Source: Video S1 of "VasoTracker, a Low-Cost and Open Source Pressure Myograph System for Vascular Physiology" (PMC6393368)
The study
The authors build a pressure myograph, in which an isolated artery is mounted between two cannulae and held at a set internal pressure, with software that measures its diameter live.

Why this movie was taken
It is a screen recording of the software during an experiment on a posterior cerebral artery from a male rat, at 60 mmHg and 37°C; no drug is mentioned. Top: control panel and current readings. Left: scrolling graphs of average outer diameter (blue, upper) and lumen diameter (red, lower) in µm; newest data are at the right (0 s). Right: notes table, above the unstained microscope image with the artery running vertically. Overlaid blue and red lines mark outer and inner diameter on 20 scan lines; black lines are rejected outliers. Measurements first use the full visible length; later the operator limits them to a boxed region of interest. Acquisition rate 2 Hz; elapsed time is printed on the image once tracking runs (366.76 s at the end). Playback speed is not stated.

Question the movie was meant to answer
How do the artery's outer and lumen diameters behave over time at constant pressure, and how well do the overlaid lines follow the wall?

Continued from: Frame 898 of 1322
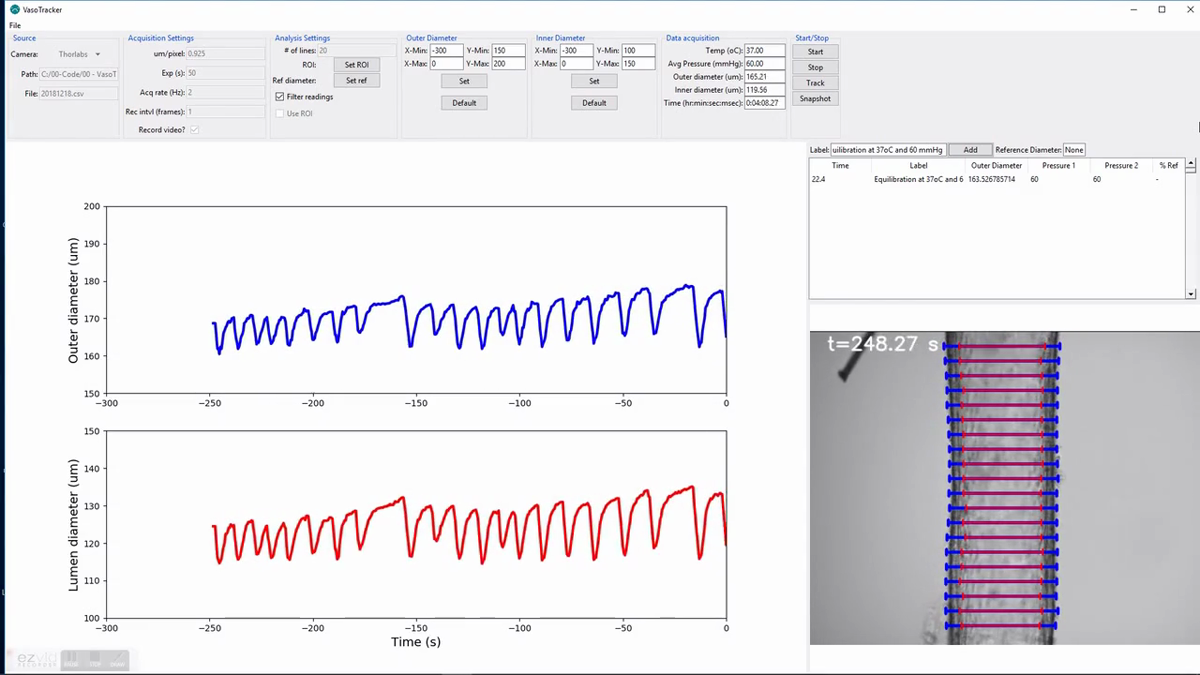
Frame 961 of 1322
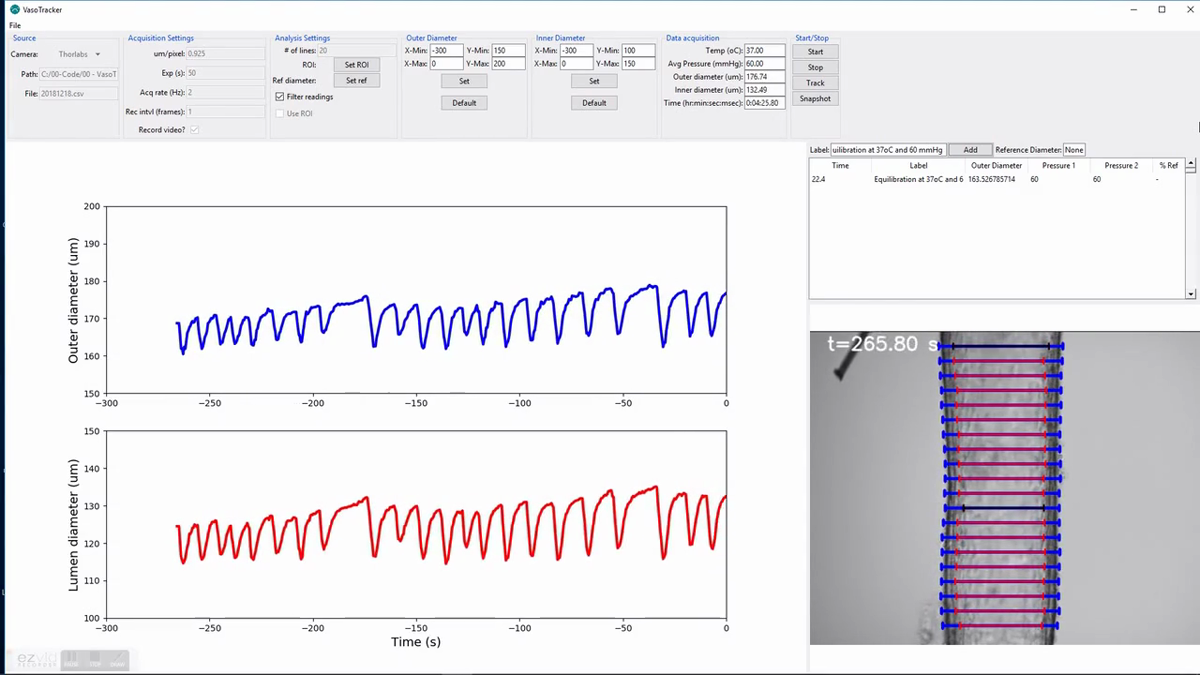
The artery is beating faster again, with shallower contractions: its smooth muscle bottomed out near 249 s at about 119 to 120 µm of lumen, and again near 259 s at about 118 to 119 µm. These troughs are about 13 and then 11 s apart, so the slower rhythm did not last. Both beats stop short of the 116 µm reached after the long pause, and each would raise resistance roughly 55%, against 80% then.

The beat near 185 s also came after about 13 s and still reached 116 µm, so a shorter gap alone does not explain the weaker beats. The shallow beat near 108 s likewise came straight after the deep contraction that ended the first pause. A strong beat may leave calcium stores or ion channels partly spent for the next one, but that is a guess from two examples.

Between beats the wall still springs open quickly and then eases, reaching 176.74/132.49 µm about 7 s after the last trough. The relaxed calibre therefore remains wider than at the start, and baseline tone is probably still low.

Both walls move together along the segment, so the cells stay coupled; two lumen readings are rejected.

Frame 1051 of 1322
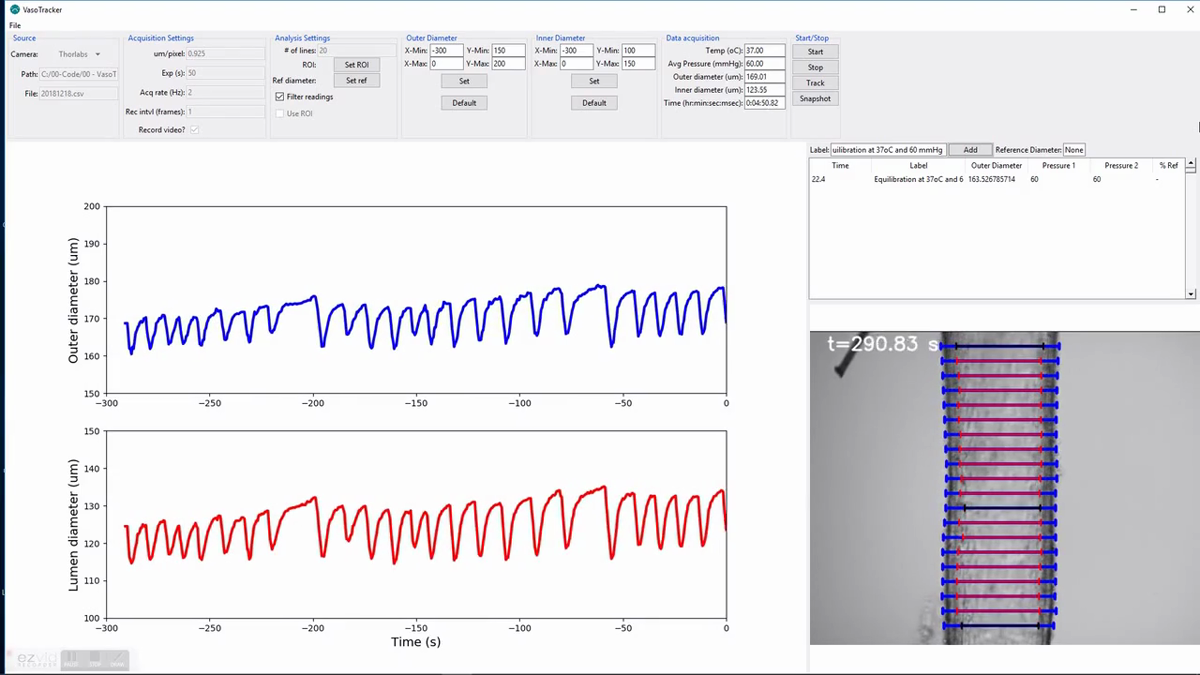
The artery is keeping the faster rhythm while opening wider between beats. Its smooth muscle contracted twice more, with troughs near 270 and 280 s, and is shortening again now at 169.01/123.55 µm. Beats are still about 10 to 11 s apart, and both lumen troughs stopped near 119 to 120 µm, so the moderately shallow contractions persist.

The relaxed lumen just reached about 134 µm, nearly its width after the long pause, though this gap was only about half as long. That weakens my earlier idea that wide crests mainly reflect extra relaxation time. Falling baseline tone between bursts, perhaps from lower resting calcium or more hyperpolarised muscle, is now more likely, and continuing equilibration could contribute. The latest swing from trough to crest changes resistance by roughly 60%.

Wall area remains near 10,400 to 10,500 µm², and both walls move inward along the segment, so coordination holds. Three lumen readings are rejected.

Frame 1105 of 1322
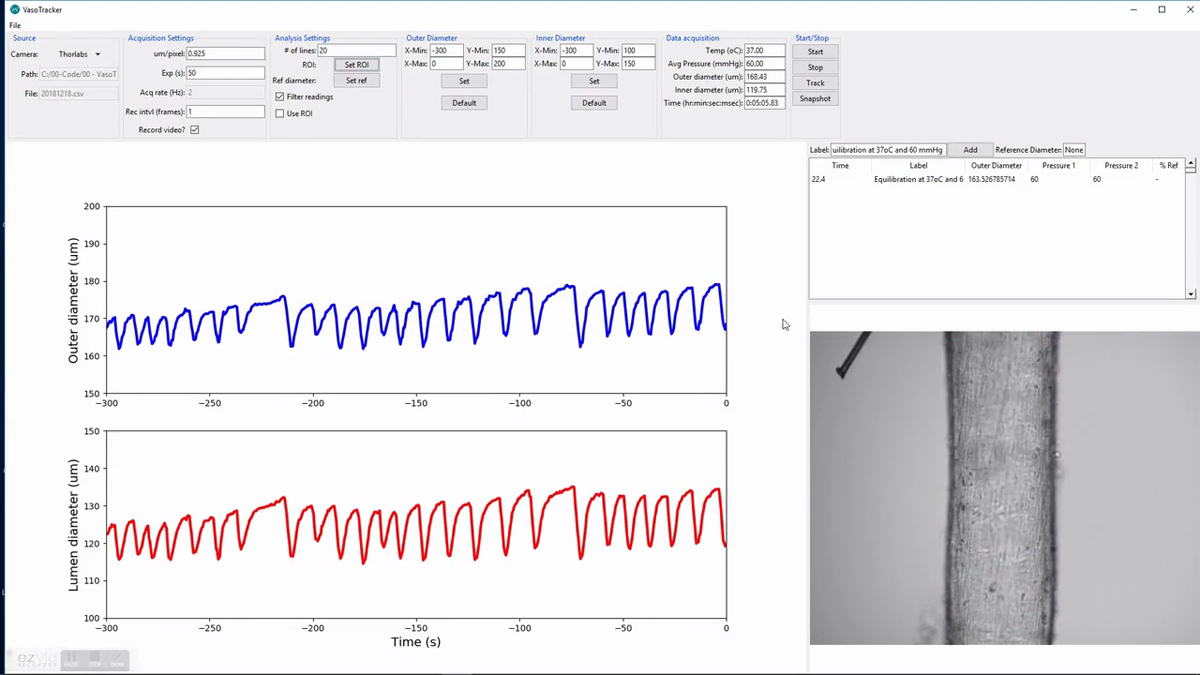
The artery has slowed slightly without contracting clearly harder. Its smooth muscle finished the shortening under way in the last note with a trough near 292 s at about 120 µm of lumen, re-opened to about 134 to 135 µm by 302 s, then contracted again within about 3 to 4 s to roughly 119 µm. These troughs come 12 to 13 s apart, so the 10 to 11 s rhythm did not last. The extra recovery time deepened the beat by only about 1 µm, which further weakens the idea that depth depends simply on recovery of calcium stores or channels. Each swing still changes resistance by roughly 60%.

Recording has paused at 305.83 s, with 168.43/119.75 µm as the last reading, so the graphs' halt is not muscle quiescence. The lumen had just turned from 119.18 µm, so the muscle was probably starting to relax. The apparent wall area of about 11,000 µm² is probably an edge-placement error. The image left on screen shows fine striations along the vessel, possibly endothelium or elastic lamina in a different focal plane.

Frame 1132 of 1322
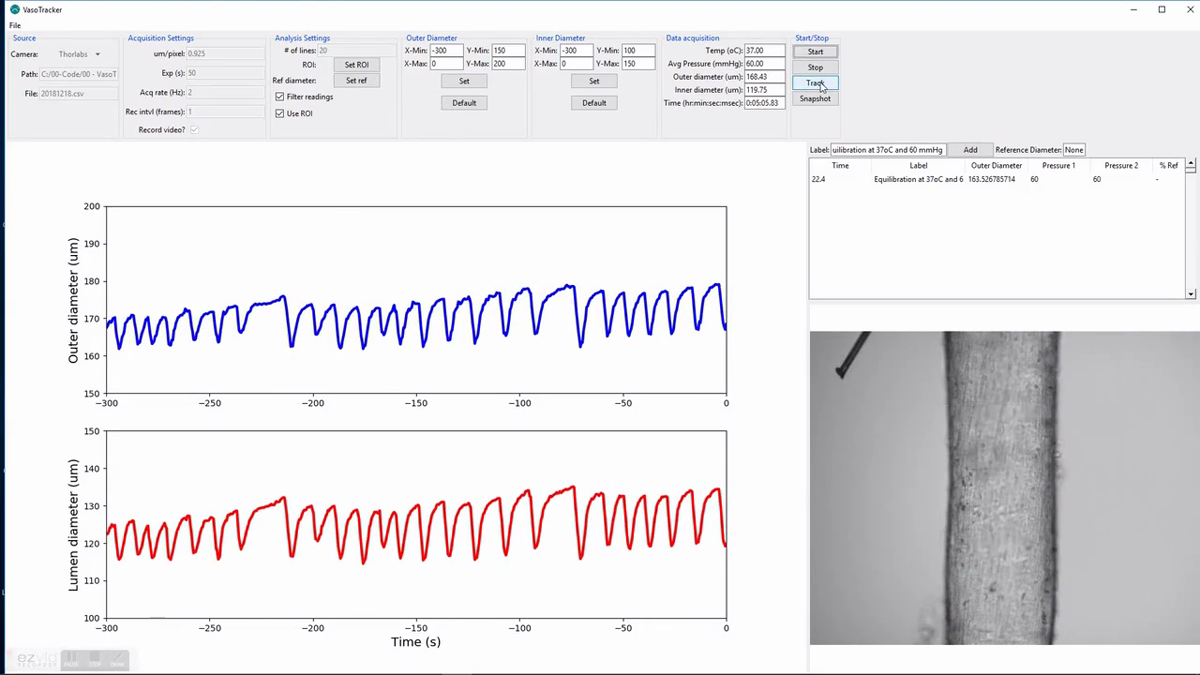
The artery's behaviour is hidden for most of this interval, because the operator has stopped, reconfigured and restarted the measurement. The image was frozen while the acquisition settings were unlocked, and the readings stay at 168.43/119.75 µm and 305.83 s, so the stillness says nothing about the muscle. A fresh image has now appeared after Start, and in it the vessel is only about 1% wider than in the frozen one. Over a gap comparable to one beat interval, the wall could have opened fully and closed again before returning to nearly the same calibre. Any contraction within the gap went unrecorded.

The operator has boxed about the middle half of the visible artery and switched on "Use ROI". This gives a useful test of coordination. If the smooth muscle cells are tightly coupled, this shorter stretch should show much the same rhythm and swing as the full-length average. If contraction spreads with a lag, its swings could be sharper or larger. Local calibre differences may also shift the absolute diameters without any change in tone.

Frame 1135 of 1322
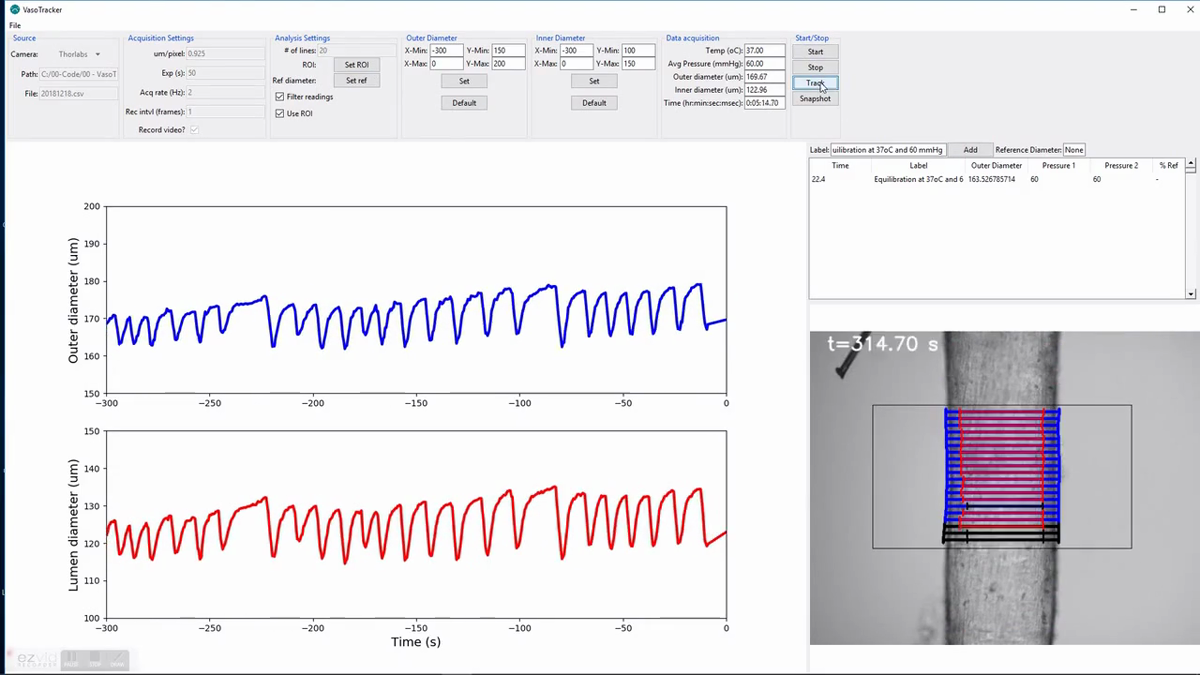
The artery's behaviour between 305.83 and 314.70 s went unrecorded, so the straight rise joining those two points is only the software bridging the gap, not a slow, steady dilation. The muscle had time to relax widely and contract again. About 9 s after earlier troughs the lumen was often above 130 µm, whereas it now reads 122.96 µm, with 169.67 µm outside. A single part-contracted reading cannot tell whether the wall is shortening into a new beat, opening again after a hidden one, or held narrow by an unusually long contraction.

This first reading comes only from the boxed middle stretch, and the vessel was slightly narrower midway, so part of the difference may be local calibre rather than tone. One point cannot test coordination; the coming beats can. The edges are mostly well followed, but the lowest outer readings and three lumen readings are rejected, where the lines jump outward on the outer wall and inward on the lumen.

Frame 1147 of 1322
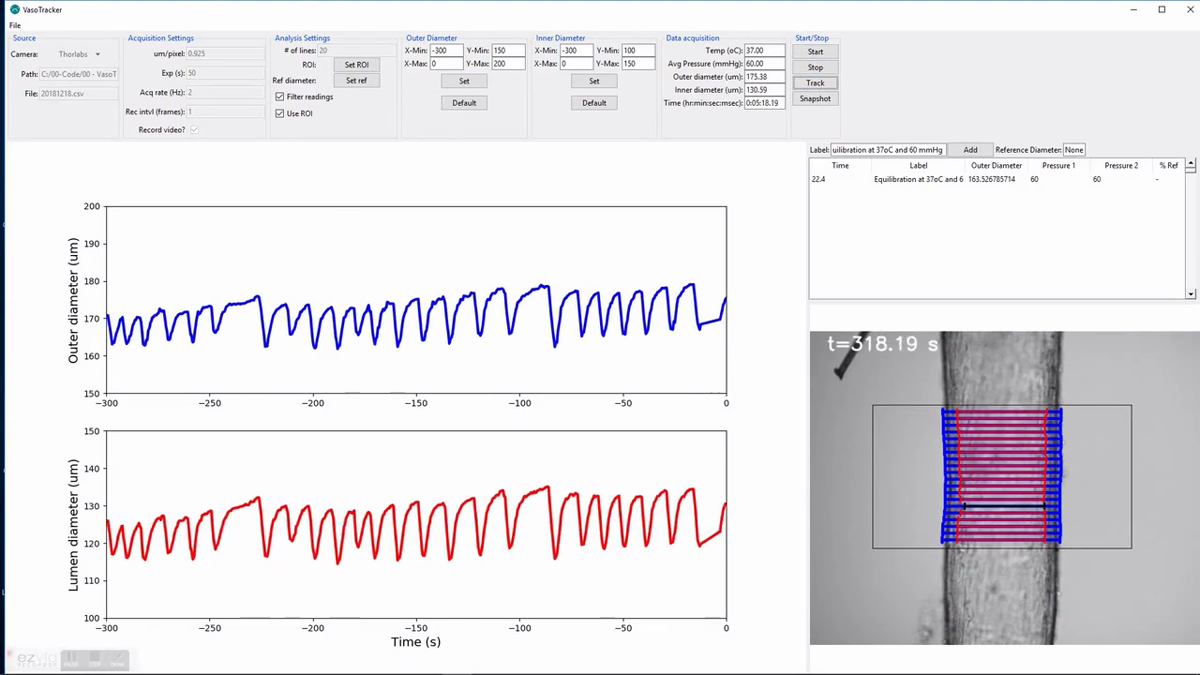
The artery is relaxing: over 3.5 s its smooth muscle lets the wall open from 169.67/122.96 to 175.38/130.59 µm. The muscle probably contracted and passed its trough during the unrecorded gap, only about 7 to 8 s after the previous one, as fast as the earliest beats. A contraction held unusually long is also possible.

The lumen widens at about 2 µm per second, probably as calcium is cleared, myosin is dephosphorylated and the steady 60 mmHg stretches the slackening wall. This would cut resistance by about 20%. The wall thins from about 23.4 to 22.4 µm while its cross-sectional area stays near 10,750 µm², as expected when the same tissue is spread wider.

The artery also widens on both sides of the boxed stretch, supporting coordinated relaxation. The opening is uneven, about 6% toward the wider end and 2% toward the other, as contraction has also been. The outer edges are now well followed, with one lumen reading rejected.

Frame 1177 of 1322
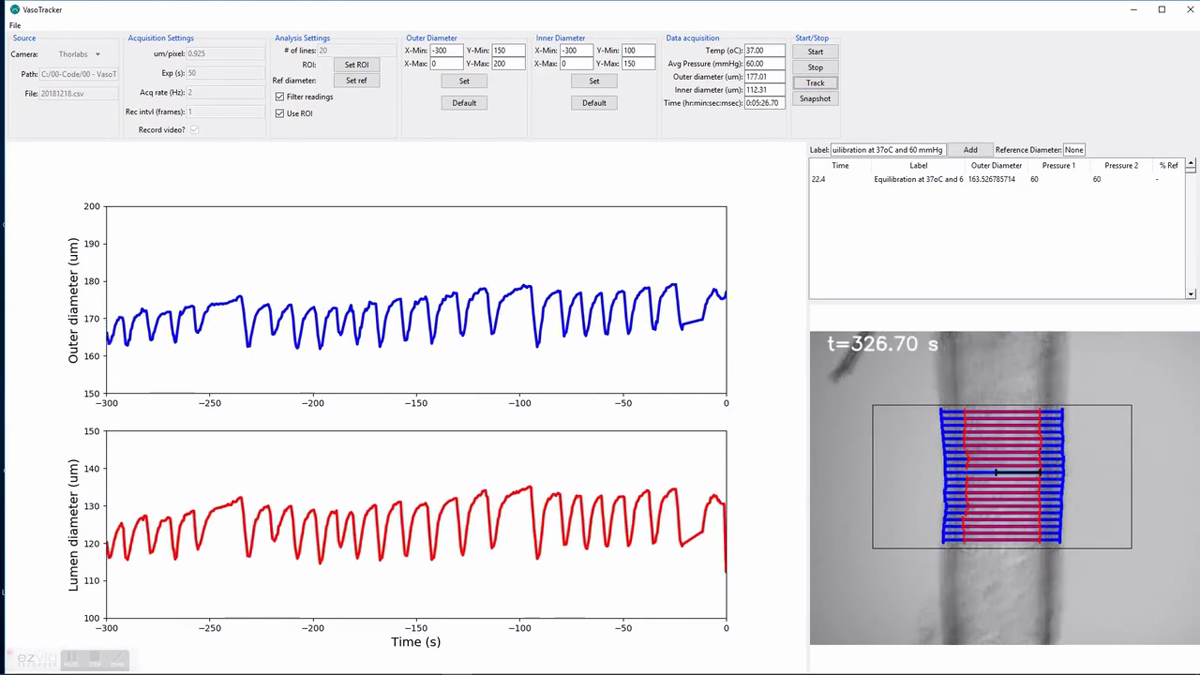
The artery finished relaxing, then may have begun to contract just as focus was lost. Its smooth muscle let the lumen open a little further, to about 132.8 µm by roughly 321 s, then both diameters slipped by about 2 µm and levelled near 175.4/130.5 µm. That dip could be the start of shortening, but it is too small to call a beat.

The lumen then reads 112.31 µm, below every earlier trough, while the outer diameter reads 177.01 µm. These values imply a wall about 32 µm thick and nearly 40% more wall tissue, which is impossible within about a second. The vessel is out of focus, so its blurred wall bands look thicker, pushing the outer lines outward and the lumen lines inward.

Neither number is a true diameter, but the midline of the wall, halfway between the two and less disturbed by blur, also fell by about 8 µm. So a contraction may already be under way beneath the blur. One would be due, 12 to 15 s after the hidden trough.

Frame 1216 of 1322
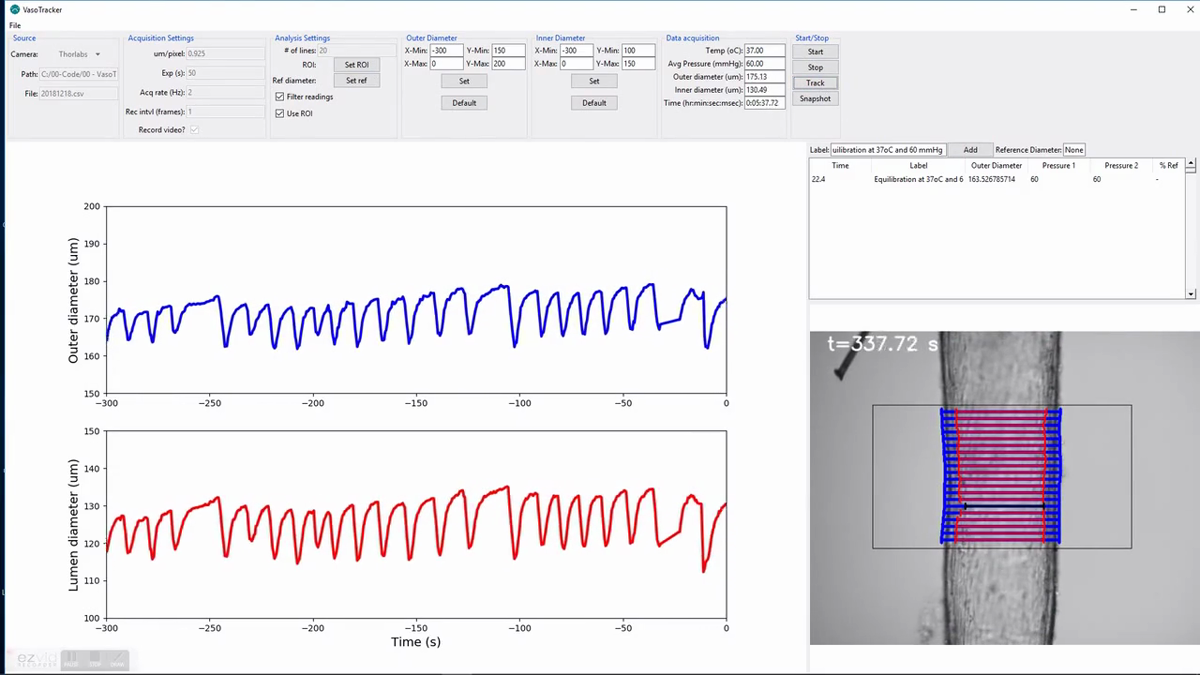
The artery did contract: once focus returned, its smooth muscle had drawn both edges inward, to about 162 µm outside and 115 µm across the lumen near 328 s. The artery narrowed on both sides of the boxed stretch as well, so this is a real beat and not a leftover focus error. The blur hid its start, and the apparent outer fall, about 15 µm in 1 s, is therefore an unreliable speed.

The trough is among the deepest recorded, so the shallow beats near 120 µm did not mean the muscle had weakened. The wall then relaxed in two phases, quickly until about 333 s, then slowly to 175.13/130.49 µm, cutting resistance by about 40%. This probably reflects calcium removal and myosin dephosphorylation, with pressure stretching the slackening muscle.

Wall area is again plausible at 10,300 to 10,700 µm². The boxed stretch swings much as the full-length average did, supporting coupled cells. The edges are well followed by the end, with one lumen reading rejected.

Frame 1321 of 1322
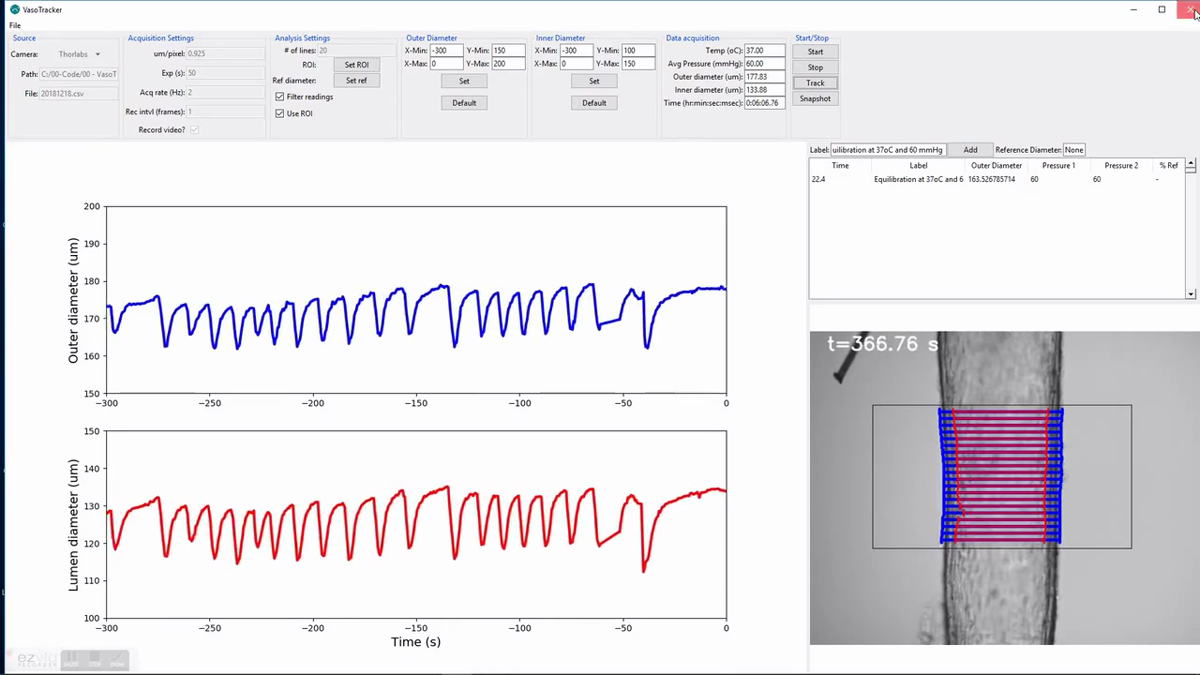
The artery has gone quiet: its smooth muscle has not contracted for about 39 s since the trough near 328 s, the longest gap in the recording. The lumen crept from 130.49 to about 134 µm, then levelled off, ending at 133.88 µm with 177.83 µm outside. The creep is uneven: beyond the box, the vessel's wider end opens by about 4% while the other end barely changes, so tone is probably fading mainly in one part of the wall. Wall area stays near 10,700 µm², so the edges are believable, despite a small inward kink in one stretch of the lumen line.

The oscillator has probably stalled, perhaps because the muscle is more hyperpolarised or its calcium release is not reaching threshold, while pressure and temperature still read steady. The plateau matches earlier crests of 134 to 135 µm, so those wide crests probably approached a limit set by the stretched wall or steady residual tone. Only a fully relaxed reference diameter could tell which.

The recording ends here, so this may be another pause, not the end of vasomotion. At constant pressure, this artery's diameter swings in irregular bouts and has no single resting value.

